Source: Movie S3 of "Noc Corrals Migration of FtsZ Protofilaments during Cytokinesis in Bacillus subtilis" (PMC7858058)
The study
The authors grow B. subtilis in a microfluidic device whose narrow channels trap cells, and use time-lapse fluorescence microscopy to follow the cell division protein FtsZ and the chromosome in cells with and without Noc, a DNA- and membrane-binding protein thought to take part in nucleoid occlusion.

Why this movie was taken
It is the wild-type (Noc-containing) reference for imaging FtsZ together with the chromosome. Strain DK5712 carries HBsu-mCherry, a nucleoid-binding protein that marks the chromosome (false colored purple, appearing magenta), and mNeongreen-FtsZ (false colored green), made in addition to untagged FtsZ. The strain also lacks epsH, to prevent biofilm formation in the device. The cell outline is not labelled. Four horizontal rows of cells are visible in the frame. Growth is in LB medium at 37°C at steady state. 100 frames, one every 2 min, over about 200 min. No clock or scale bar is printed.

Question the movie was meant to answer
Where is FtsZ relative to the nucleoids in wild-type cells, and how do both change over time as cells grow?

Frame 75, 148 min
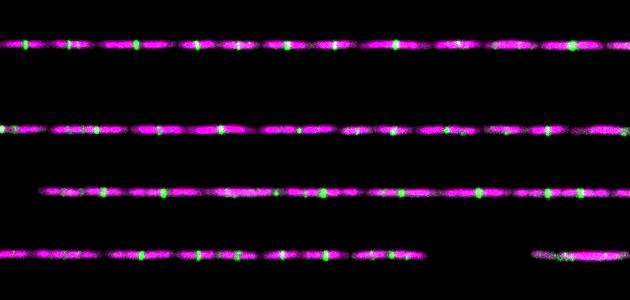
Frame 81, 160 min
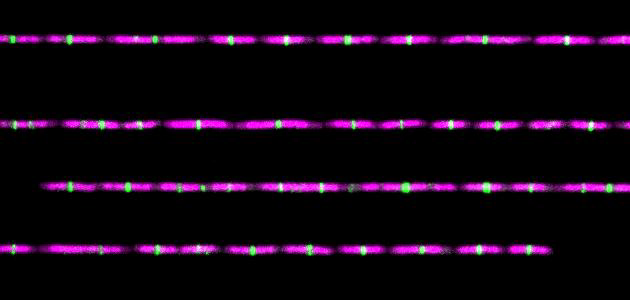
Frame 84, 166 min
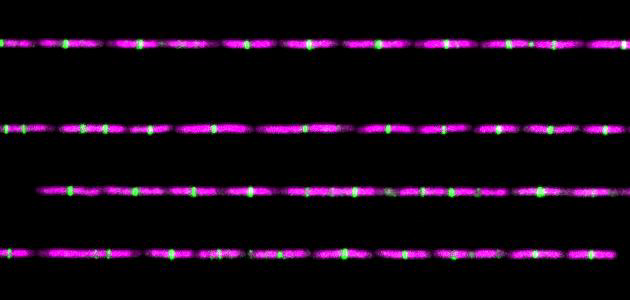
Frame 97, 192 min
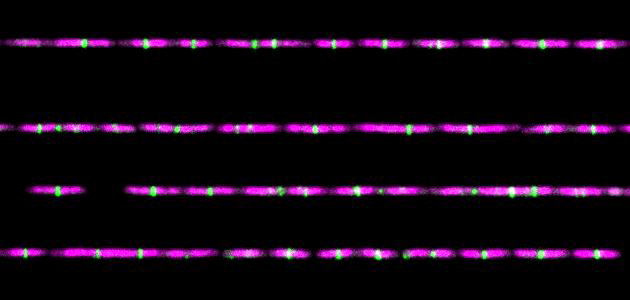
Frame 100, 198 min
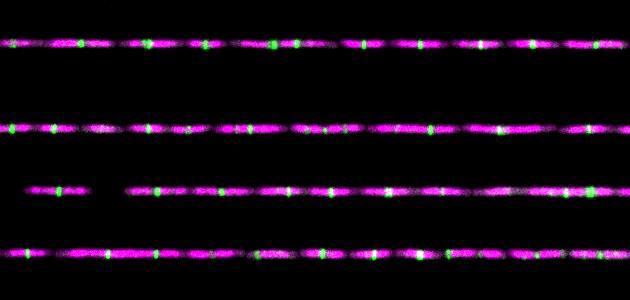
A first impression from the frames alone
A short segment holds diffuse FtsZ without a ring while it lengthens and gains HBsu signal. Seen: after both paired bands are gone, diffuse FtsZ stays in a short DNA-poor segment for about 40 min. From 168 to 192 min the segment lengthens by about half and its HBsu signal nearly doubles. Established: DNA-free minicells should not grow for long, and Min activity near poles opposes ring formation. Inference: this may be a tiny compartment that trapped FtsZ, then received or already held some DNA and grew, with nearby poles keeping FtsZ unassembled. Alternatives are unbound HBsu-mCherry, blur from neighbours, or no septum on one side. It could be an unusual view of a minicell-sized compartment returning to growth.

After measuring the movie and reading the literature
Tiny ringless bacterial compartment gains DNA-marker signal
In one compartment of about 1 µm, seen once in this wild-type movie and cut off between two neighbouring division rings, the division protein stayed diffuse for 40 minutes while a DNA-binding marker rose at least two-fold to almost normal brightness, although the compartment barely lengthened and no test shows whether it holds DNA.

Whether this compartment contains DNA, and whether its septa are closed, cannot be tested here: there is no DNA stain, membrane stain or FRAP. What follows rests on one event, the only persistent twin ring among roughly 238 ring tracks in Movie S3.

In row 3 an FtsZ ring resolves into two bands by about 112 min. Growth carries them from about 3 to 9 pixels apart; each shrinks to a dot and disappears, the right by about 146 min, the left by about 152 min. A compartment of about 1 µm is left, filled with diffuse FtsZ at two to three times the neighbours' cytoplasmic level. No ring-strength band appears in 21 of 21 frames, although the signal narrows briefly. Free FtsZ should mix within seconds through an open septum, so I infer closure on both sides.

The HBsu signal then climbs. After subtracting neighbour blur measured at free poles, core signal goes from about 82 to 209, or two-fold if the display hides a black offset. Neighbour nucleoids, ordinary gaps and focus stay level. Two measurements weaken a tidy story: total red already rises in the first 10 min although the core is nearly flat, and total FtsZ rises 1.3-fold, only partly matched by the neighbours.

Lengthening by half is not confirmed. It comes from valley spacing, which grows with contrast. The FtsZ-filled width and the gap between flanking nucleoids each grow about 15%, against about 75% expected. Return to growth is not shown.

The cause stays open. Single-step maturation of trapped mCherry fits badly, and a two-step version fits only with implausible values, but residual protein synthesis without DNA remains a serious rival. DNA trapped or pumped through a closing septum explains the accelerating rise and near-normal endpoint; yet neither neighbour loses signal, and pumping strips HU-type protein in E. coli.

No counterpart was found in S1, S2 or S4, and there is no second wild-type HBsu film. The source text and Figs 1-5 do not show it. Related parts are known: DNA-containing dwarf cells in starved B. subtilis, doublets and minicells in Min mutants, and minicells that do not elongate. What is left is one well-resolved case with an undecided cause.

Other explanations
(1) DNA-free minicell with continuing protein synthesis from inherited mRNA, or maturation of trapped HBsu-mCherry: about 30%. FOR: starting red like DNA-free cytoplasm; little growth; FtsZ also rises 1.3x, as residual synthesis would give. AGAINST: single-step maturation fits badly. A two-step maturation model fits the core almost as well as the best curve (AIC 85.0 versus 83.5), but only with its half-time at the 60 min limit and a 23-fold plateau, which is implausible; residual synthesis should fade, not accelerate (inference). (2) One septum open, HBsu or DNA entering freely: about 15%. AGAINST: FtsZ pool stays bounded; both valleys persist. Closure itself was not tested. (3) Stressed or dying minicell, autofluorescence or condensation: about 10%. AGAINST: no lysis, width steady. No viability test. (4) Blur, drift, saturation or chroma mixing: about 5%. AGAINST: spillover 1-20 units and falling, neighbours level. FOR: core red and green correlate (r=0.57), and early red and green peaks coincide at f81-88; later red of 150-212 over green of about 100 is not explained.

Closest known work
NEAREST: PMC5104909 (passages opened): wild-type B. subtilis makes DNA-containing dwarf cells of about 0.7-1.15 µm, with SpoIIIE foci at the septum of most (90% of 213), 47 of 49 regrowing. Same: small DNA-associated compartment in a wild type. Differs: aborted sporulation, polar septum, minimal medium. PMC2844427 (opened): Min-deficient cells form FtsA double rings and minicells. Same: doublet route. Differs: mutants, and wild type did not do this. PMC7078482 (opened; same lab and device): minD minicells lack chromosomes and never elongate. PMC5345879 (opened): E. coli FtsK pumps up to 80% of a chromosome into a small daughter; HupA-mCherry underreports it. Differs: species, mutant, DAPI-verified. PMC4423119 and PMC3646729: abstracts only. LEFT AS NEW: a single case of a midcell twin-ring compartment in growing Min+ Noc+ wild type whose HBsu signal climbs after ring loss.

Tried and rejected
Base-subtracted red fit (unstable early) replaced by free-pole subtraction. Valley spacing rejected as a length measure. Donor search: no loss found, weak test. My earlier wording that total FtsZ stays constant and that HBsu is flat before rising was too strong: FtsZ rises 1.31x, and only the core, not the total, is flat at first. The flat-then-linear fit of the total failed to converge (t0=45, AIC 276.5) and is not used. S4 strips and S2 hits were ordinary or migrating FtsZ, not minicells. A check was cropped off the row.

